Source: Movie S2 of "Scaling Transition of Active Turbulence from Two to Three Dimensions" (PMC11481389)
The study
The authors seal dense suspensions of swimming Escherichia coli (wild-type BW25113 carrying the light-driven proton pump proteorhodopsin; cell body about 3 by 0.8 µm; about 6% by volume) between two parallel solid walls. They vary the gap height H from 2 to 400 µm and measure the flow in the horizontal plane by particle image velocimetry.

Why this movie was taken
It is a representative recording at H = 30 µm, one of three movies at different heights (10, 30 and 170 µm). Left: bright-field video, contrast adjusted, no fluorescent marker. Right: the vorticity field (local rotation of the flow) computed from the same video, in dark red to yellow, with streamlines as thin pale lines; no colour key is printed, so which colour is which direction of rotation is not stated. Recordings were made at 30 frames per second and the movie is said to play in real time; no clock is printed. The imaging depth for this movie is not stated. Scale bar 50 µm.

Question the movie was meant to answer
What does the collective flow of the bacteria look like at this chamber height, and how does it change over time?

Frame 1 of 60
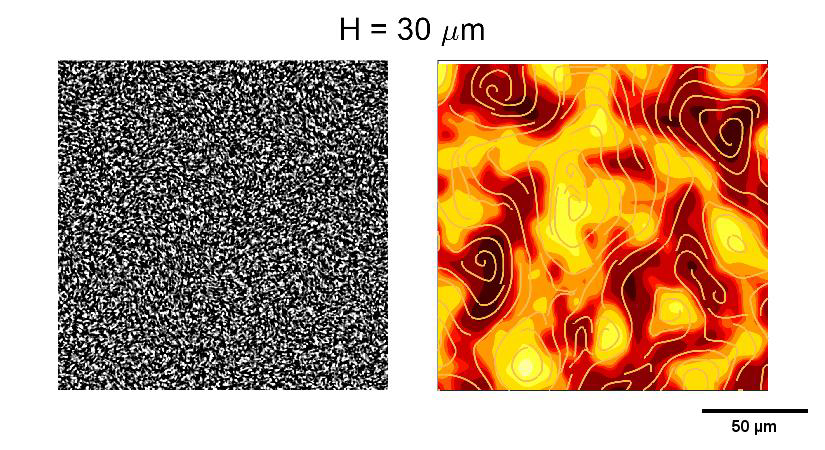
Swimming E. coli fill this sealed gap densely enough that each cell moves in its neighbours' flow. Each rod is driven by a bundle of rotating flagella, whose motors run on the proton-motive force; proteorhodopsin lets light pump protons and help sustain it. From other work, E. coli is a "pusher": it drives fluid outward along its body axis and draws it in from the sides. At high density these flows destabilise uniform alignment, so cells reorient together and stir jets and vortices much larger than themselves. The solid walls add drag and limit how far such flows can spread, so varying the gap tests what sets vortex size and lifetime.

The population is already in collective motion. The bodies crowd the field fairly evenly, with no obvious clusters or empty zones and no single orientation across it, yet the computed flow contains patches of opposite rotation, several with streamlines wound around a core. These swirls span roughly 20–50 µm, many cell lengths and comparable to the 30 µm gap. They vary in size and shape, with winding streams between them and no regular lattice, as expected for bacterial turbulence. The spiralling streamlines might reflect flow out of the plane, or just measurement error. Vortex persistence cannot be judged from one frame.

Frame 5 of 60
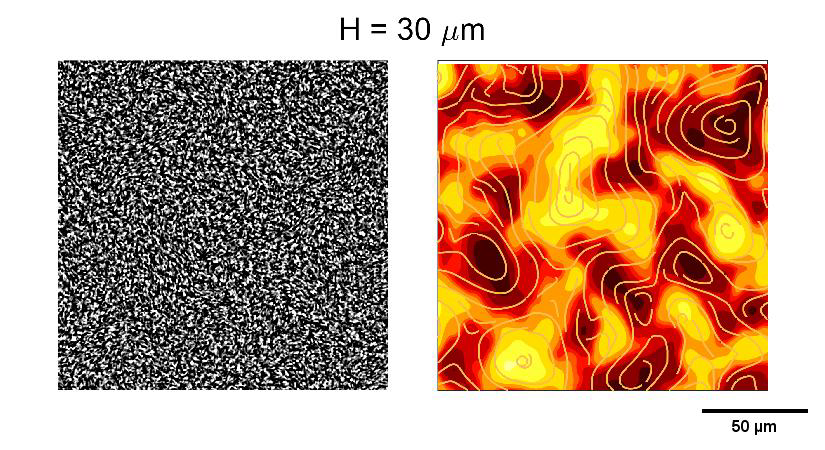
The swimmers are reshaping their shared flow while its largest vortices survive. The strong swirls at the left, upper right, right edge and lower left keep their sense of rotation and shift by only a few micrometres, about a body length or two. Between them the flow changes faster: the upper-left swirl flattens and loses its tight core, the central one tightens into a bent, elongated eddy, and a loose swirl right of centre gathers a distinct core. Small eddies of that same rotation form below it, while opposite-rotating patches beside them narrow. If these are consecutive recorded frames, this took about 0.13 s.

Cells stay evenly crowded, so the change probably lies in how neighbours align and push fluid rather than in their density. Neighbouring vortices probably shear and turn the cells between them, redirecting their thrust. The left swirl's spiral becomes a closed loop, which weakens the case for steady out-of-plane flow there.

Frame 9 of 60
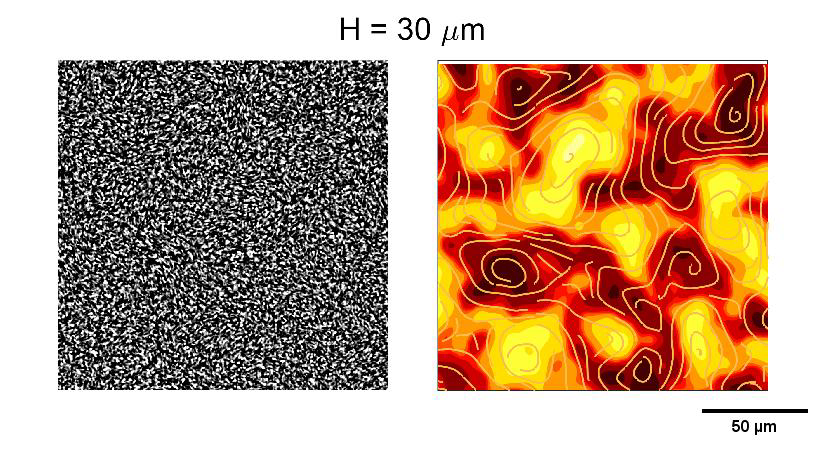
The bacteria start to split one vortex while rebuilding others, all without pausing their collective flow. The bent central eddy begins to divide: its upper limb gathers into a compact, stronger core, while its lower arm becomes a swirl of its own, still joined to the limb by a weak neck of the same rotation. Opposite-rotating flow lengthens into the gap between them, probably as cells there realign and their thrust feeds that counter-rotation. The left vortex stretches sideways and nearly joins its same-rotation neighbours in a band, and the upper-left swirl regains the core it had lost, so that loss was temporary. The lower-left swirl stays almost in place.

The left core moves about 10 µm. If frames are consecutive that is over 70 µm/s, whereas the bright-field cells move with a flow of about 30 µm/s typically and rarely above 65 µm/s. Both speeds would shrink together if frames were spaced further apart, so the rotation pattern must move partly by reorganisation and not only by carrying cells. Streamlines flicker between loops and spirals, so spiral shape alone is poor evidence of out-of-plane flow.

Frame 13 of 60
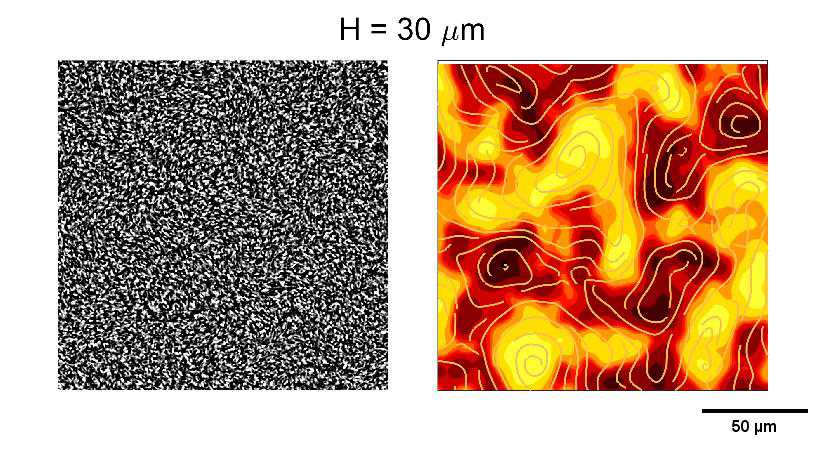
The bacteria first finish dividing the central eddy, then rejoin its two parts and spin up a counter-rotating partner beside them. Opposite rotation cuts the last neck for about a tenth of a second; the tongue it forms is then progressively pinched off from its source on the right, so the upper core and lower swirl reconnect around it in a hook. Meanwhile the stretched flow to the right strengthens, winds up and separates from the upper-right vortex as a swirl of its own. Streamlines run nearly parallel between this pair, where both rotations drive fluid the same way; cells probably align along that stream, and their thrust could feed both vortices.

Below, two same-rotation eddies fuse into one elongated vortex. The left core moves only about 2 µm and its sideways band weakens, so its earlier jump was not steady drift. The left, upper-right and lower-left vortices have now lasted about 0.4 s if frames are consecutive, outliving the connections between them.

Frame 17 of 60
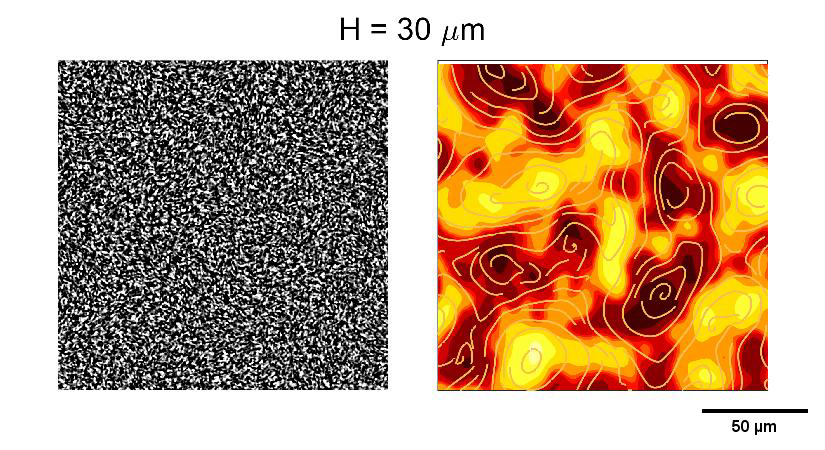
The bacteria move the central eddy's centre by handing rotation from one patch of cells to another, and the eddy's two limbs begin to come apart again. A second core forms on the left of the upper limb, briefly coexists with the old one, then replaces it. The centre thus shifts about 20 µm without a core travelling that distance, which supports reorganisation over cells being carried. Opposite-rotating flow pushes into the neck to the lower limb and leaves only a thin strand joining them, so the reconnection noted earlier is already weakening.

Meanwhile the fused eddy at lower right contracts from an elongated shape into a rounder vortex with one core, and the counter-rotating partner above it closes into loops. A small swirl of the same rotation winds up left of the isolated limb. Shear from these neighbours probably turns cells in the neck and weakens their common rotation. The upper-right and lower-left vortices stay nearly in place, so local remodelling still outpaces the loss of the strongest vortices.

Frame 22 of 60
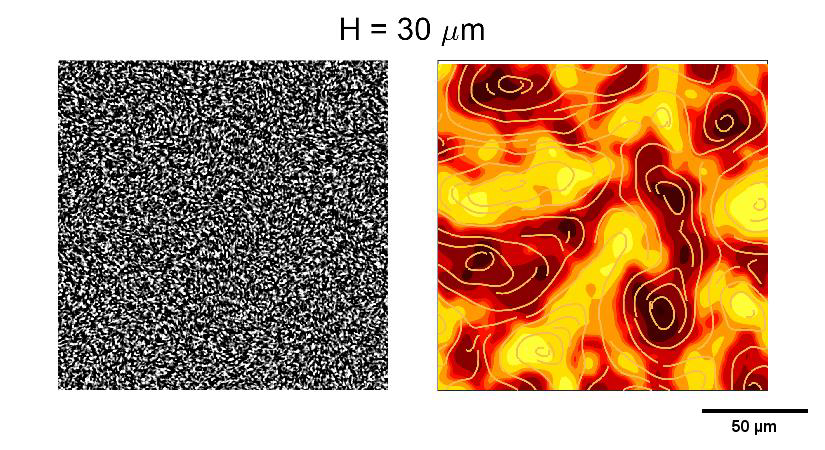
The bacteria are linking neighbouring eddies of like rotation, so the scattered swirls become longer, alternating bands. Once opposite rotation has cut its neck, the lower limb of the old central eddy leans over and joins the lower-left vortex in one diagonal band. On one side of this band, the small swirl merges with the left vortex and loses its own spiral core. On the other, the counter-rotating partner and the fused eddy below it connect through a neck, though each keeps its own core. Cells in these gaps probably turn with the strengthening flow on either side, adding thrust to it instead of opposing it.

Linking does not mean strengthening: the lower-left vortex loses its intense centre as it joins the band and its swirling speed falls from about 36 to 27 µm/s, perhaps because its rotation spreads out or its cells lose their coordinated alignment. It still turns in place, and the upper-right vortex persists too, about 0.7 s after the start if frames are consecutive. Cell crowding remains even, again favouring realignment over accumulation.

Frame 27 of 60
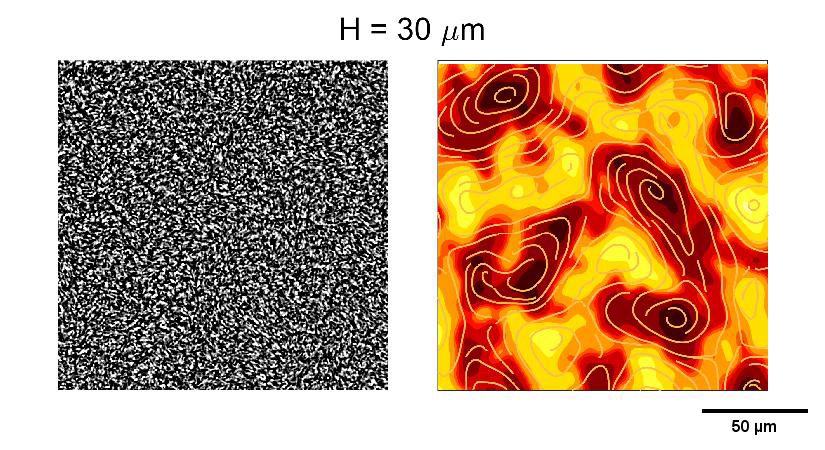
The bacteria are undoing the diagonal band they had just assembled, so linking like-rotating eddies looks like another brief rearrangement rather than growth toward larger structures. Its middle thins to a weak neck, with the lower-left vortex turning around its own core and the former limb winding up as an arched swirl. Below that swirl, the fused eddy turns from upright to lying sideways and pushes into the gap; the cells there probably realign with its flow and stop supporting the band. The counter-rotating partner stretches diagonally over the other side and its winding broadens, while still joined to the fused eddy by a neck.

The left vortex repeats the handover seen earlier in the central eddy: its original core fades as another strengthens about 20 µm nearer the centre, and opposite rotation notches in between them. The central eddy's upper limb splits into patches. The upper-right vortex persists, about 0.9 s after the start if frames are consecutive, so cores outlast their links.

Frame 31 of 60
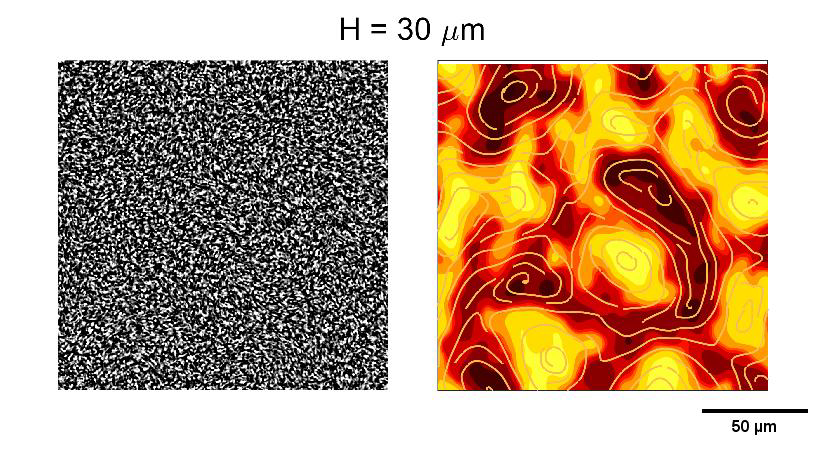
The bacteria are isolating the former limb of the central eddy as a compact vortex, while the opposite rotation around it joins into a wrap. The last neck to the lower-left vortex parts at the start, so the diagonal band is gone. The arched swirl fills in below and becomes a slanted oval about 25–30 by 45 µm, near the gap height on average, with closed loops at its core. The counter-rotating partner and fused eddy progressively widen their neck until elongated loops run along both. The fused eddy pays for this link: its broad winding shrinks to a small core at the band's end, while its other side thins into a bridge reaching the left vortex. This bridge keeps the diagonal band severed.

Opposite vorticity around a vortex is expected where its swirling speed falls off steeply, so the wrap is probably partly the vortex's own sheared edge, with realigning cells adding thrust. The left vortex completes its handover to one core, then shrinks as its arm toward the centre breaks away. The lower-left and upper-right vortices persist, about 1 s after the start if frames are consecutive.

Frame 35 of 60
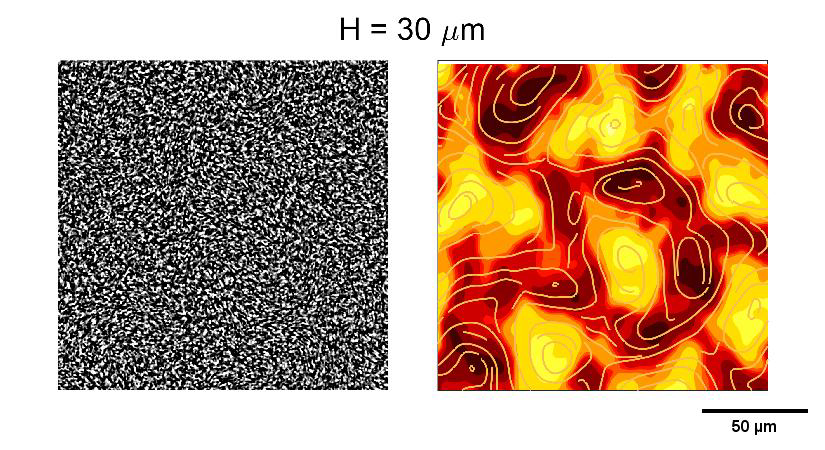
The bacteria now surround the compact vortex on nearly every side with opposite rotation, but that wrap breaks into separate swirls as it closes. The long loops uniting the counter-rotating partner and the fused eddy divide into an upper core and a right-hand core, and rotation then gathers into another below. On the open left flank, a weak strand strengthens and reaches toward the upper core. The compact vortex swings from slanted toward upright as its neighbours rearrange, but it keeps its roughly 25 by 44 µm size and its swirling speed of about 35 µm/s, so nothing shows that the wrap squeezes it.

The new cores sit about 30–50 µm apart, so the wrap returns to swirls near the usual size. From other work, aligned pushers are unstable to bending, so cells lined up along the curved stream may have buckled it into separate eddies.

The left vortex loses its strong core and flattens into a weak band, so its earlier shrinkage continues, while the upper-left swirl broadens and intensifies. The lower-left and upper-right vortices persist, about 1.1 s after the start if frames are consecutive.

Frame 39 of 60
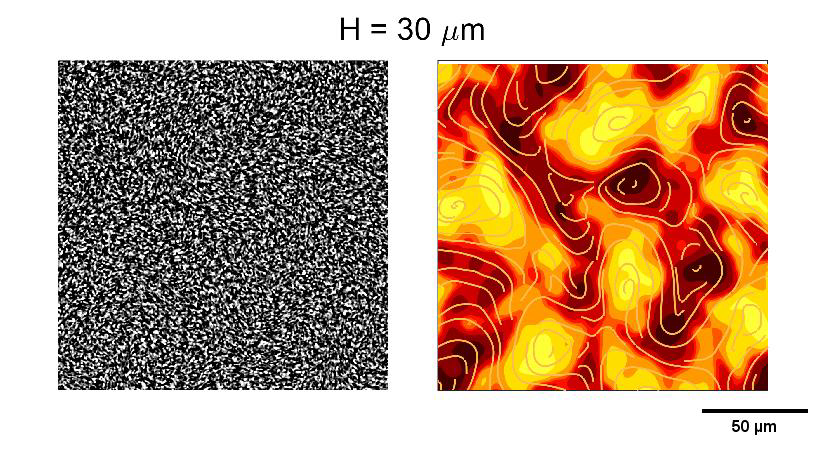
The bacteria open up the ring of opposite rotation around the compact vortex, so it proves as temporary as the bands before it. The strand on its left flank strengthens and joins the upper-left swirl, which loses its broad core and is drawn out into a diagonal arm. This arm runs between vortices that turn the opposite way; their facing edges drive fluid in opposing directions, so it is probably a shear layer in which cells are turned and stretched into line. What remained of the left vortex is cut off from the ring as opposing rotation breaks through, and a small swirl at the arm's tip winds up only briefly.

On the other flank, the right-hand and lower cores rejoin in one elongated loop, while the upper core becomes rounder and more separate. The compact vortex now stands upright, shrinks a little and slows from about 34 to 29 µm/s, so being surrounded does not strengthen it. The lower-left and upper-right vortices still turn nearly in place, about 1.3 s after the start if frames are consecutive.

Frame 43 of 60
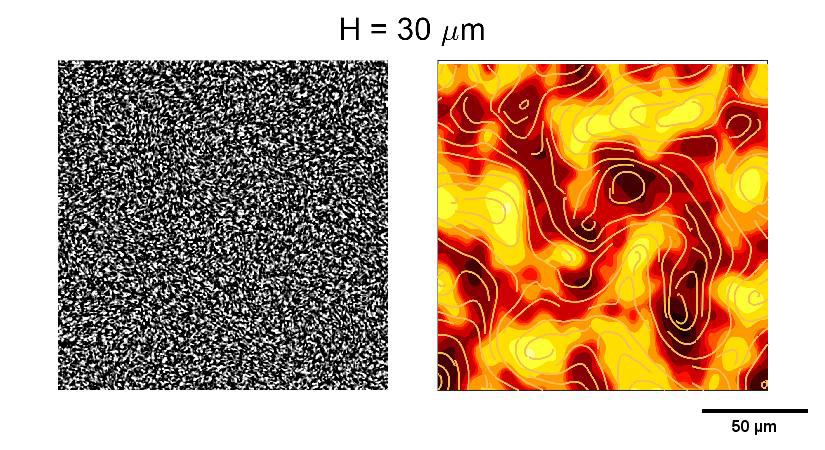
The bacteria begin to roll the sheared diagonal arm into separate swirls while consolidating the rotation on the compact vortex's other flank. The arm first runs as one smooth strip, then a small core curls up near its inner tip and closed loops appear at its upper-left end. Shear layers are prone to this kind of roll-up; here the bending instability of aligned pushers probably contributes. Both swirls are new and may not last.

On the other flank, the right-hand core fades as the lower one strengthens about 25 µm away, with both briefly sharing one elongated loop: another handover. That vortex now connects to the round, steady upper core by a stronger band, so the ring is partly rebuilding there. The compact vortex shrinks into a weak diagonal strip.

Above, two like-rotating swirls merge into one long band. The lower-left vortex stretches sideways but persists; the upper-right one weakens near its original place, about 1.4 s after the start if frames are consecutive.

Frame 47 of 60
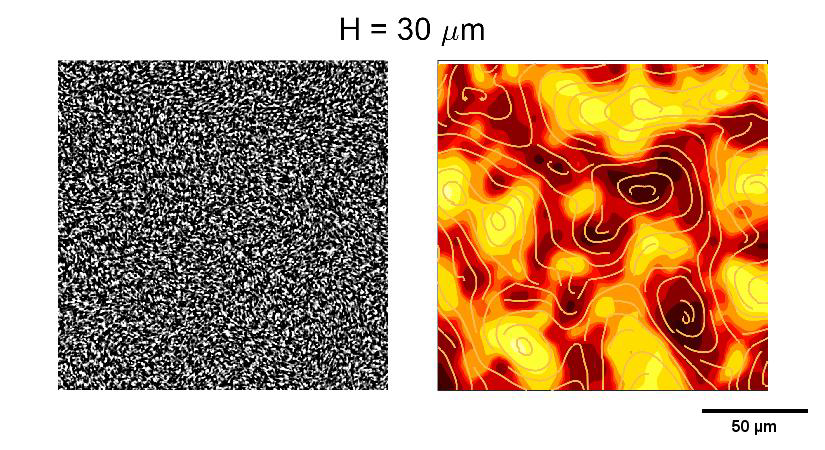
The bacteria pull the sheared arm apart and bring its inner-tip swirl into the circulation around the round upper core. That tip swirl stays within about 5 µm of where it formed, so this part of the roll-up has held so far. The upper core widens sideways and strengthens until common streamlines wrap both. Rotation also bridges above them, pinching off a tongue of opposite rotation from the long band overhead and leaving it as a small island. The arm's upper-left swirl fares worse: its tight core loosens and its winding shifts outward, while a weak new core appears mid-arm.

On the other flank, the strong band to the lower core weakens and thins without parting, so that rebuilding is already fading, and the lower vortex rounds up. The former compact vortex is reduced to a small patch, cut off below. Cells probably realign fastest in these links, where neighbouring flows compete. The lower-left vortex tightens again and the upper-right one holds its place, though weakly, about 1.5 s after the start if frames are consecutive.

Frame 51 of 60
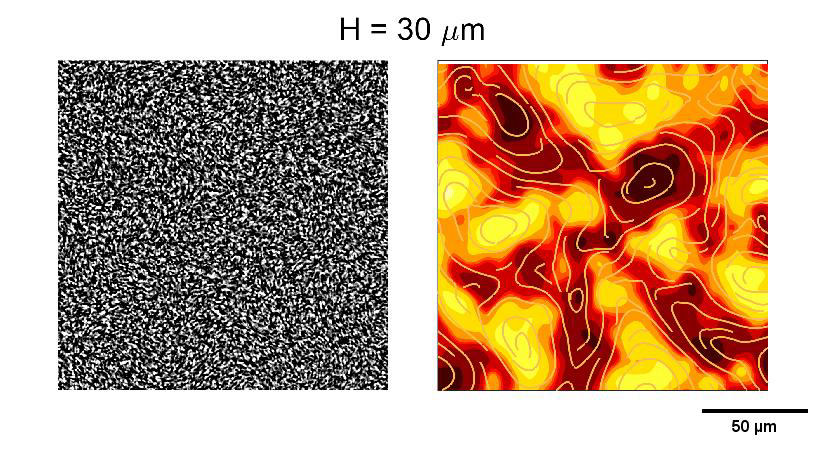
The bacteria drive a new strip of rotation between two vortices that both turn the other way, with no travelling swirl supplying it. A patch below the tip swirl and another at the lower edge strengthen, join through a neck and form an upright strip beside the lower-left vortex. Both neighbours push fluid into opposing streams there, so cells probably turn in that shear and add thrust to it.

The round upper core holds its swirling speed near 32 µm/s, but the tip swirl beside it shrinks and uncoils. The sheared arm's upper-left swirl reverses its decline, regaining an intense core along the arm. The lower vortex loses its band to the upper core and is drawn out diagonally, its winding shifting about 15 µm and slowing. The compact vortex's remnant winds up again.

The upper-right vortex, long weakening, now loses its loops and opens into through-flow, so it lasts about 1.7 s if frames are consecutive. The lower-left vortex persists, now more upright; crowding stays even.

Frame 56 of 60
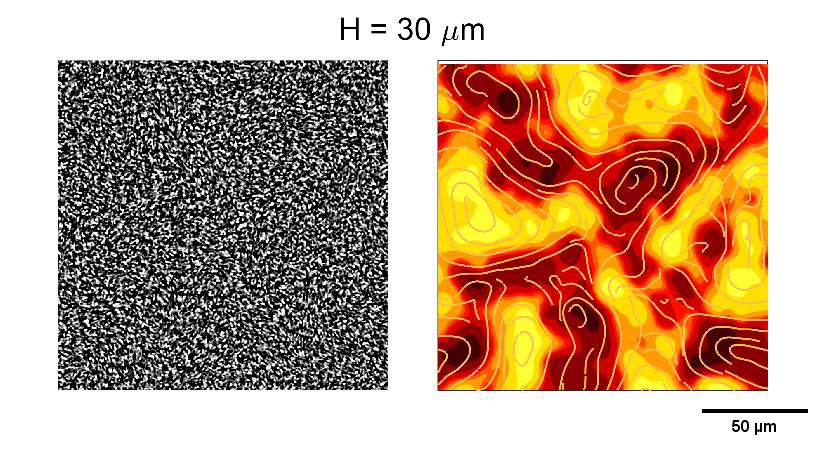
The bacteria turn the new upright strip into a vortex and detach it from the round upper core, so it now sustains its own rotation. Its streamlines go from a small loop to broad winding in nearly the same place, consistent with local realignment of cells rather than arrival of a travelling swirl. Meanwhile, like-rotating patches to its left join in a sideways band over the lower-left vortex, which narrows from roughly 30 to 20 µm but keeps turning.

Opposite rotation severs the strip's old neck: an island below the upper core merges with swirls on the left into a long band that then touches a patch beyond the neck. Within this band, winding passes to a stronger core about 20 µm farther left, another handover. The lower diagonal band also breaks, its upper part fading while the lower vortex turns sideways.

A second core strengthens mid-arm, so roll-up continues there. At about 1.8 s if frames are consecutive, vortices still vary around the gap height with no net coarsening.

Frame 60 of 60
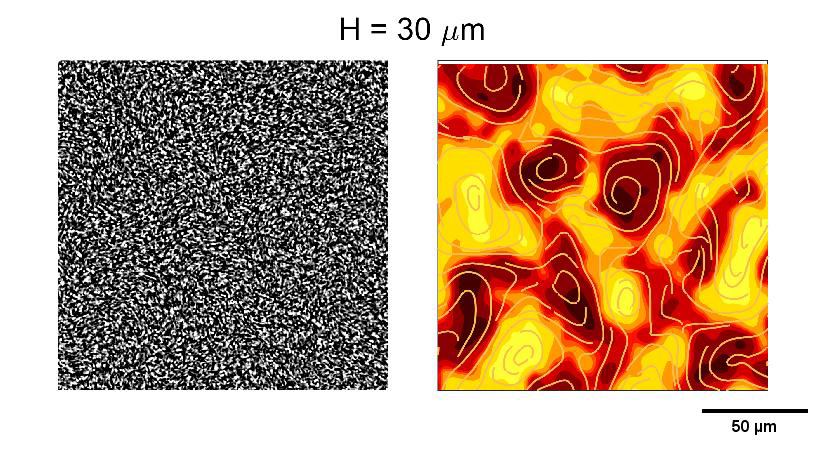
The bacteria finish rolling the sheared arm into two separate vortices. Its mid-arm core winds into closed loops while opposite rotation cuts it off from the upper-left swirl, which rounds up as well. This supports shear roll-up, though the pushers' bending instability could produce the same pattern.

The upright-strip vortex holds its rotation but contracts and tilts as its lower end breaks away. Beside it, a patch of opposite rotation curls into a compact vortex about 20–25 µm long. Fluid between the two moves the same way, so cells aligned along that stream could feed both. The sideways band thins at the strip end and its winding gathers into a strong, elongated vortex near the left edge. The lower-left vortex broadens again and tilts.

About 2 s after the start if frames are consecutive, the cells remain evenly crowded and vortices remain near the 30 µm gap height. In this clip, the population sustains a preferred swirl scale while continually remaking individual swirls. Whether the gap sets that scale requires the other heights.

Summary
Each E. coli pushes fluid with flagella powered by the proton-motive force. In a dense suspension these flows turn neighbouring cells, whose thrust then feeds the shared flow. Throughout this movie the cells sustain opposite-rotating vortices, mostly 20–50 µm across, in flow of about 30 µm/s, while crowding stays visibly even; local realignment, rather than accumulation, probably drives the changes. The bright-field texture shows no measurable alignment of cells with the flow, so realignment is inferred. Times assume consecutive frames at 30 per second.

From 0 to 0.6 s the central eddy divides, reconnects and divides again, and its centre jumps about 20 µm by a handover between cores. By 0.7 s like-rotating swirls link into a diagonal band, which breaks by about 0.9 s. At 1.0–1.1 s opposite rotation wraps a compact vortex, then splits into separate swirls. At 1.3–2.0 s a sheared arm forms and rolls up into two vortices, while the upright strip becomes a vortex of its own. The lower-left vortex turns near one place throughout. The left vortex fades by about 1.1 s, and the upper-right one slows to about a third and comes apart near 1.7 s.

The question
At 30 µm the collective flow is bacterial turbulence: irregular, opposite-rotating vortices near the gap height in size, with streams between them and no lattice or net rotation of the whole field. Vortices stretch, split, merge and exchange cores within tenths of a second, while some last one to two seconds. The vorticity pattern loses half its correlation in about 0.3 s. Frames 1, 31 and 60 show that the typical size persists despite rearrangement; frames 17 and 47 show the remodelling.

The movie answers the question clearly for appearance and short-term change, but only partly for time course. About two seconds cannot give full lifetimes or exclude slow periodic behaviour, and frame spacing is assumed. This height alone cannot show that the gap sets vortex size. The companion movies support a link: the distance at which vorticity changes sign is about 12, 22 and 43 µm at 10, 30 and 170 µm, so swirls grow with the gap but less than in proportion. Each height is a single recording, and the 170 µm flow nearly outgrows the field.

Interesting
1. Vortex centres jump by handover (frames 13–17, 27–31, 39–43), faster than the flow carries cells. Rotation may pass between patches of cells instead of travelling with them. I am fairly confident of the pattern, less of the mechanism. Tracking sparse fluorescent cells and passive beads alongside the vorticity would test it.

2. The lower-left vortex stays within about 15 µm for the whole clip while nearby links vanish. About 40% of the vorticity variance here is a fixed pattern, against 20–25% in the companion movies. It could be chance, or pinning by a wall defect or a few stuck cells. Confidence in pinning is low. Longer recordings, repeated at the same and at shifted positions, would show whether vortices keep returning there.

3. Opposite rotation wraps the compact vortex and then splits (frames 31–35), and the sheared arm rolls up (frames 39–60). Bending of aligned pushers could contribute, but shear alone might suffice. I am moderately sure of the sequence and unsure of the cause. Measuring cell orientation with the flow, then dimming the light to reduce thrust, would test whether bending precedes vorticity and slows with weaker swimming.

